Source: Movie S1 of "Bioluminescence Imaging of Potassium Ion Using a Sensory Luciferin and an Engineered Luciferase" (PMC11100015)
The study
The authors make a luciferin carrying a K+-binding crown ether (potassiorin) and engineer a luciferase (BRIPO) to work with it, then test the pair as a light-emitting K+ indicator in purified protein, cultured cells, neurons and mice.

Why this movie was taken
It is part of the test in cultured cells. HEK 293T cells expressing BRIPO are kept in a low-K+ buffer (about 5 mM KCl) with luciferin, presumably potassiorin (the control luciferin is DTZ; the movie title does not say which). They are treated with nigericin (a K+ ionophore), bumetanide (Na+/K+/2Cl- cotransporter inhibitor) and ouabain (Na+,K+-ATPase inhibitor); the time of addition is not stated. One panel, pseudocoloured bioluminescence, colour bar 0 (black) to 255 (white). With potassiorin, light is dimmer when K+ is higher; it also depends on the luciferin supply. 40x objective, 10 s exposures with no interval; no clock. Scale bar 50 µm.

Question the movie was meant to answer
Does the bioluminescence of individual cells change over the recording with this drug treatment, and if so how, when and in which cells?

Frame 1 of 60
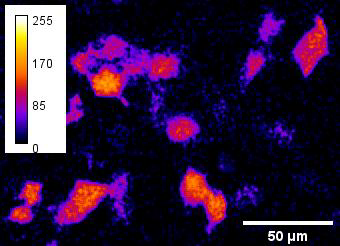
These HEK 293T cells make their own light: BRIPO oxidises luciferin that enters from the medium, so each cell's output depends on its enzyme, its luciferin supply and its K+, because the authors describe supplying potassiorin in this experiment. Mammalian cells normally hold K+ near 140 mM because the Na+,K+-ATPase, helped by the Na+/K+/2Cl- cotransporter, imports it against leak through channels. In roughly 5 mM external K+, nigericin should let K+ run down its gradient in exchange for H+, while ouabain and bumetanide block its recovery. Falling K+ would then relieve the dimming of potassiorin and brighten the cells, although acidification or changing luciferin supply could also alter the light.

At the start, most expressing cells keep angular or tapered, attached shapes, some touching in pairs or a cluster, and one is rounder. Light fills their bodies without an obvious dark nucleus. One cell in the cluster and a touching pair are brightest, while several neighbours barely exceed background. This spread probably reflects mainly unequal BRIPO expression, so one frame cannot rank cells by K+; each must serve as its own baseline. Even the brightest remain below the top of the scale, leaving room for a rise. Whether the drugs are already present cannot be told.

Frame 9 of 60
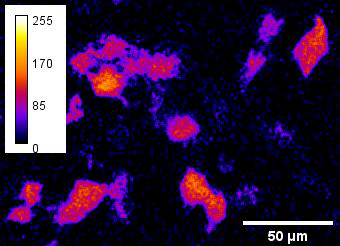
The initially brighter cells lose a little light while most dimmer ones hold steady, so no K+-loss response is visible over these roughly 80 s (eight 10 s exposures). The brightest cell of the cluster, the lower touching partner, the two small cells near the edge and the large tapered cell each dim by about a tenth, mostly in the first few exposures; the upper partner dims by about half that. The diamond-shaped cell, the rounder cell and the dimmer upper cells of the cluster barely change, and the faintest cells are too close to noise to judge.

Dimming that falls mainly on the brightest cells suggests that light production itself is the cause. Probably BRIPO uses luciferin faster than it is replenished where the enzyme is abundant, or the enzyme loses activity during turnover, as many luciferases do. A K+ rise would also dim potassiorin, but nothing in this treatment should load cells with K+ from a 5 mM bath. If the drugs are already present, their effect is not yet outweighing this decay; otherwise, this is the baseline drift. Cell outlines stay essentially unchanged, with no obvious swelling, rounding or detachment.

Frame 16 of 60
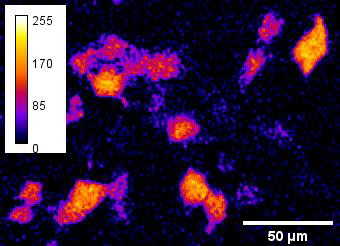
The cells have stopped dimming and now brighten abruptly, the first change in the direction expected if K+ is leaving and potassiorin is being relieved. For about a minute most hold nearly flat, while the diamond-shaped and rounder cells creep up by 7-8%; then many jump within a single 10 s exposure, about 150 s in. The diamond-shaped cell gains about 40%, its two dim neighbours about a third, the elongated cell and the upper touching partner over a fifth, and the rounder cell, lower partner and bright cluster cell about 15%. The upper cluster cells and the small pair near the edge gain 10% or less.

Such a sharp onset probably marks drug addition. Nigericin could drive K+ out this quickly, whereas blocking the pump and cotransporter alone should act more slowly through leak. The strongest early gains lie together around the diamond-shaped cell, as if the drug, or a fresh supply of luciferin, reached that side first. The unequal gains argue against a purely uniform change in detection, but cell-free background also steps up by about a quarter, so a shared optical or display change may add to the rise. Cell outlines hold, so rounding does not explain it.

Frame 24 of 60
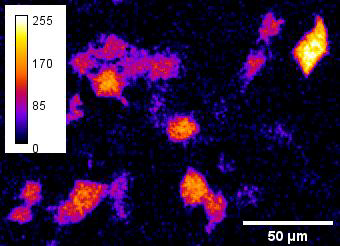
The cells' shared brightening splits into different courses, brief in most and longer-lasting in a few. The bright cluster cell jumps again in the next exposure, to about 40% above its level before the rise, then falls back; by about 230 s it, the large tapered cell and several cluster neighbours are below where they stood 80 s earlier. The upper touching partner climbs until about 190 s, while the lower gains less and drops below its pre-rise level. The rounder cell also peaks near 190 s and stays about a third above its earlier level, as does the diamond-shaped cell's upper neighbour. The diamond-shaped cell climbs to about 1.8 times its earlier level near 210 s and holds close to that; only a few percent of its area reaches the top of the scale, so clipping hides little.

The diamond-shaped cell also changes inside its steady outline: its centre brightens far more than its tapered tip. K+ should even out across one cell within about a second, so this probably shows the cell thickening centrally as the tip thins. Thickening alone would only redistribute light, not nearly double the total. Neither luciferin loss nor mixing acting equally on every cell explains the different courses. Probably K+ loss differs in timing and extent, against continuing substrate or enzyme decay, although local luciferin delivery, uptake or acidification remain possible. Decay alone could end a brief peak.

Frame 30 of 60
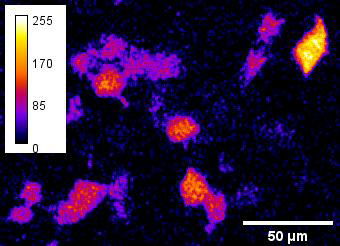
The brightening phase has given way to a gradual decline in all clearly lit cells, now including those that held out longest. Over this minute (about 230-290 s) the upper cluster cells and the bright cluster cell lose about a fifth of their light, the large tapered cell, the small pair near the edge and the touching pair 10-15%, and the rounder cell nearly a tenth. The diamond-shaped cell loses least, about 7%, and remains much the brightest. Its centre stays much brighter than its tapered tip, so its internal redistribution has not reversed.

Probably K+ release has slowed or reached its limit, so potassiorin gains little further relief while luciferin depletion or BRIPO inactivation continues. Inhibition by the spent luciferin is another possibility, as proposed for NanoLuc with native coelenterazine (PMC10687086). Acidification from nigericin's K+/H+ exchange, measured in other human cells (PMC9693507), could add to the loss. K+ recovery is less likely with import blocked, but this signal alone cannot exclude it. Falling ATP is an unlikely direct cause, since luciferases using DTZ-type substrates generally need none. Outlines hold, with no sign of lysis or detachment.

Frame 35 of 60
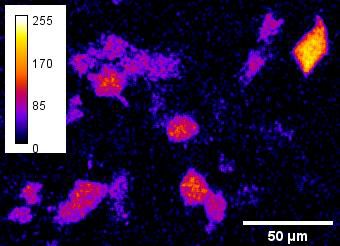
The cells remain in the slow decline that followed their brightening, with no second response over these 50 s (about 290-340 s). Nearly all clearly lit cells lose a similar fraction, roughly a tenth: the bright cluster cell, the rounder cell, the large tapered cell, the small pair near the edge, the upper touching partner and the diamond-shaped cell. The lower partner and the diamond-shaped cell's upper neighbour lose slightly less, and the far-end cluster cell loses most, close to a fifth.

That shared fading fits luciferin depletion or BRIPO inactivation, with little new K+ release to offset it. The diamond-shaped cell still stands about 40% above its pre-rise level and far outshines the cluster and touching pair, which were brighter at the start. Common proportional decay would not reverse that order, so its gain has outlasted the brightening itself. Probably its K+ remains low, although a lasting difference in luciferin uptake would look the same. Its tip is still dim relative to its centre, so its altered thickness profile probably persists. Outlines hold, so lysis or detachment does not explain the loss.

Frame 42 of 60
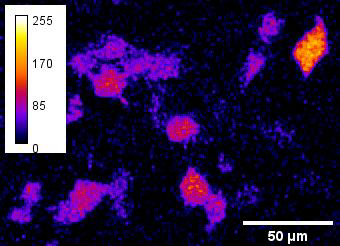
The cells continue the slow run-down over these 70 s (about 340-410 s), without a second brightening or any sudden loss. The diamond-shaped cell, the rounder cell, both touching partners, the large tapered cell and the small pair near the edge each lose some 10-17% of their light, while the bright cluster cell loses less. The far-end cluster cell, which had been fading fast, now hardly changes.

Such gradual fading across separate cells still fits luciferin depletion or BRIPO inactivation best, with K+ loss probably near its limit. Slow acidification could contribute, and K+ regain cannot be excluded. The diamond-shaped cell is now fading as fast as most others, yet it keeps a large lead and stays above its pre-rise level, so its earlier gain is being eroded but has not disappeared. The cluster cell's thin process also stays lit, and outlines hold, which argues against rupture and leakage of BRIPO.

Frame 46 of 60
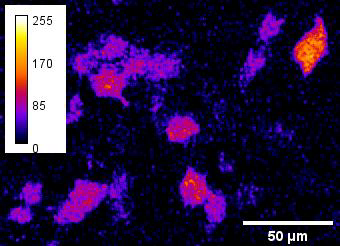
The cells barely change over these 40 s (about 410–450 s). Only the diamond-shaped cell clearly dims, and only slightly. The rounder cell, the bright cluster cell, the large tapered cell and the upper partner of the touching pair vary no more than their exposure-to-exposure flicker, and the lower partner is at most a little dimmer.

This need not mean the diamond-shaped cell is behaving differently. If all cells lose a similar small fraction of their light, the loss is easiest to see in the brightest one. The result fits slow luciferin depletion or BRIPO inactivation, with K+ probably near a new low level and no further release large enough to show. A substantial K+ regain should dim the cells faster than this, though a slow partial one could hide within the decay. The cells keep their shapes and the cluster cell its lit process, so nothing suggests lysis.

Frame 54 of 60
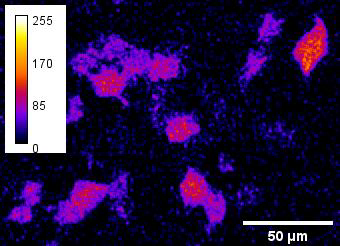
Most cells hold nearly steady or dim slightly over these 80 s (about 450-530 s), but the cell at the far end of the cluster, away from the bright cell, turns the other way. It brightens in steps from about 490 s, by roughly a fifth, while the upper cells of the cluster fade a little. The rise builds over several exposures, so flicker alone is an unlikely cause.

Luciferin depletion or BRIPO inactivation cannot raise light, so something in this cell must be outweighing them. Late K+ loss relieving potassiorin is possible, as are easier luciferin entry and a change of position or focus; its outline does not settle which. Simple thickening would redistribute light rather than add it. With its neighbours fading, a fresh luciferin supply to the whole cluster is unlikely.

The diamond-shaped cell dims by about 14% and is back near its level before the rise, though still the brightest. It now fades faster than most cells, which are almost flat, so decay shared by all no longer accounts for its whole loss; partial K+ regain, a pH change or faster local luciferin use could contribute. The rounder cell dims slightly and the large tapered cell is nearly flat, with no sign of lysis.

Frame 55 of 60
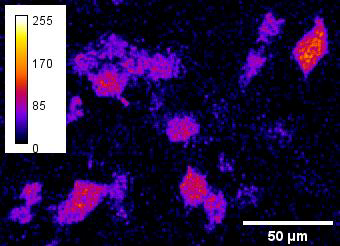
The cell at the far end of the cluster loses much of its apparent late gain in this single 10 s exposure (about 540 s), dropping back toward the level of its immediate neighbour. If late K+ loss has relieved potassiorin there, K+ should not return within seconds while the pump and cotransporter are inhibited, so this drop by itself is more likely noise at low photon counts. One low exposure cannot cancel a rise that built over several, and whether the gain is real needs more exposures.

The rounder cell also dims, while the bright cluster cell, the large tapered cell and the touching pair show only small, mixed changes. The diamond-shaped cell is nearly steady at about its pre-rise level and keeps its lead over cells that now sit well below theirs. One exposure is too short to reveal the slow luciferin or BRIPO run-down, and no outline suggests lysis.

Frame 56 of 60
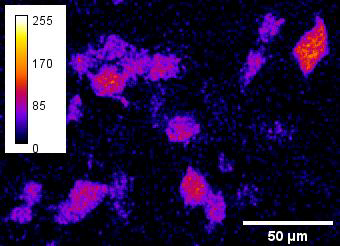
The cells show no new shared response in this single 10 s exposure (about 550 s); their changes go in both directions. The large tapered cell and one of the small pair near the edge dim, the bright cluster cell brightens slightly, and the rounder cell, touching pair and diamond-shaped cell stay about the same. A shared shift in luciferin supply or a new wave of K+ loss should move most cells the same way, so this is probably mostly photon noise on top of the slow run-down.

The cell at the far end of the cluster regains most of the light it had just lost. K+ is unlikely to swing back and forth within 10 s steps with its import blocked, so that one-exposure dip was probably noise, and a modest sustained gain beneath the flicker remains likely there. Its cause, whether late K+ loss, luciferin entry or focus, is still open. The diamond-shaped cell keeps its lead, and the cells hold their outlines.

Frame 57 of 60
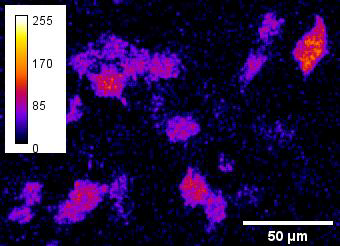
The cells show no new shared response in this 10 s exposure (about 560 s). The rounder cell looks a little dimmer, the large tapered cell slightly brighter, and the bright cluster cell, the touching pair and the diamond-shaped cell nearly unchanged. Mixed changes this small are probably photon noise over the slow loss of luciferin or BRIPO activity, since a fresh wave of K+ release should relieve potassiorin in many cells at once.

The cell at the far end of the cluster slips slightly but stays above both its level of about 100 s earlier and its immediate neighbour. Its modest gain has therefore lasted through the flicker. A cell with its K+ import blocked should stay relieved once K+ has left, so late K+ loss remains possible, as do better luciferin entry and a change of focus.

The bright cluster cell looks narrower along its lower side, but its process tip stays lit and its light remains confined, so patchy dim signal at the margin is likelier than shrinkage or BRIPO leakage. The diamond-shaped cell keeps its lead.

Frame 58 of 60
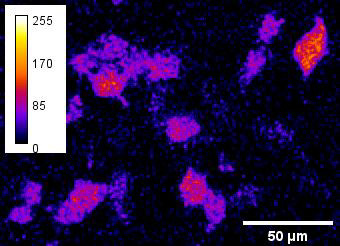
The cells remain in their late, nearly steady state, with no new shared response in this 10 s exposure (about 570 s). The rounder cell regains a little light, mainly on one side, while the touching pair and the diamond-shaped cell hold about level and the large tapered cell slips slightly. The bright spots within cells also shift between exposures. Real K+ differences should not persist across one small cell, because K+ diffuses through cytosol in about a second or less, so this shifting patchiness is probably photon noise.

The cell at the far end of the cluster holds its level and is now clearly brighter than its immediate neighbour, so its modest late gain persists without growing. That fits a lasting change in this cell, but not one cause over another. The bright cluster cell's process again looks continuous with its body, which supports noise at a dim margin rather than shrinkage. The diamond-shaped cell remains the brightest, near the level it had before its rise.

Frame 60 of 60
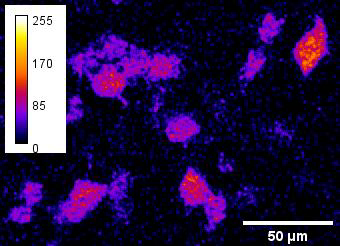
The cells end the recording in the same late state, with no shared response over these last 20 s (about 570-590 s). The bright cluster cell looks slightly dimmer, while the upper partner of the touching pair dips and recovers, and the lower partner looks slightly brighter. The rounder, large tapered and diamond-shaped cells hold about level. Such opposite small changes are probably photon noise over slow luciferin or BRIPO run-down. The far-end cluster cell finishes about a fifth brighter than near 450 s, so its late gain has lasted.

Over the whole movie, individual cells do change: one abrupt brightening near 150 s, brief in most and longer in the diamond-shaped cell, its upper neighbour and the rounder cell, then a fade. Rapid nigericin-driven K+ loss relieving potassiorin is the likeliest cause. The diamond-shaped cell ends at about its starting brightness while most cells end 20-47% below theirs, so part of its response may remain, though its lead has been shrinking. Without a marked drug addition or a K+-insensitive DTZ control here, altered luciferin delivery or pH cannot be excluded. Cells keep their outlines to the end, with no sign of lysis.

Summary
These HEK 293T cells glow because BRIPO oxidises luciferin entering from the medium. The authors supplied potassiorin, which high cytosolic K+ dims. Cells normally hold K+ near 140 mM using the Na+,K+-ATPase and the cotransporter. In about 5 mM external K+, nigericin should release K+ in exchange for H+, while ouabain and bumetanide prevent its return.

Over the first 80 s the brighter cells dimmed by about a tenth while dimmer ones held steady. Near 150 s many brightened abruptly, first and most around the diamond-shaped cell, then built to peaks over 10-60 s. Typical gains were about 30%, but the diamond-shaped cell reached 1.8 times its earlier level. The gain was brief in most cells and longer in the rounder cell, the diamond-shaped cell and its upper neighbour. From about 230 s all clearly lit cells faded, probably through luciferin depletion or BRIPO inactivation. After about 410 s most nearly levelled off, while the diamond-shaped and rounder cells kept fading and one cluster cell rose. At 590 s most cells were 20-47% dimmer than at the start; the diamond-shaped cell and its upper neighbour were back near their starting levels. Outlines held, with no sign of lysis.

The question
Yes, the light of individual cells changes, and the typical rise matches the roughly 30% the authors report for this treatment, but the movie alone cannot tie it to the drugs or to K+. The abrupt rise appears in frame 16. By frame 24 the diamond-shaped cell is almost double its frame 1 level, the rounder cell and the diamond's upper neighbour are over a third above theirs, the bright cluster cell is about at its own, and the small pair and lower touching partner are below. Frames 46 to 60 show the faded state. Nigericin-driven K+ loss is the likeliest cause. The unknown addition time and the lack of a DTZ control leave luciferin delivery and pH open. Cell-free background also steps up by a quarter in frame 16, and background and image grain increase through the movie, as if the display had been rescaled against decay; the true fade may be steeper than it looks. The faintest cells are unreadable.

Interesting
The two touching cells start almost equally bright but diverge: by frame 24 the upper is above its starting level while the lower has dimmed, and the upper stays about a third brighter. Such close neighbours should receive similar drug and luciferin, so the difference is probably intrinsic, in K+ loss, luciferin uptake or BRIPO stability. I am confident of the divergence, not its cause. Repeating with DTZ and a fluorescent tag on BRIPO would help separate these.

The far-end cluster cell gains about a fifth between frames 46 and 60, through strong flicker, while most cells stay flat. Late K+ loss, easier luciferin entry or a focus change could explain it. Confidence is moderate for the gain, low for its cause. Adding luciferin late, then high K+ with nigericin, would test supply and remaining K+ sensitivity.

As the diamond-shaped cell brightens, its tapered tip falls from nearly as bright as its centre to about 60% of it, within an unchanged outline, and the rounder and tapered cells show no such shift. Since K+ evens out quickly, the cell has probably thickened centrally, perhaps as ion loss altered its volume or cytoskeleton. Confidence is moderate for the shift, low for its cause; confocal volume imaging with Na+ and pH indicators would test this.

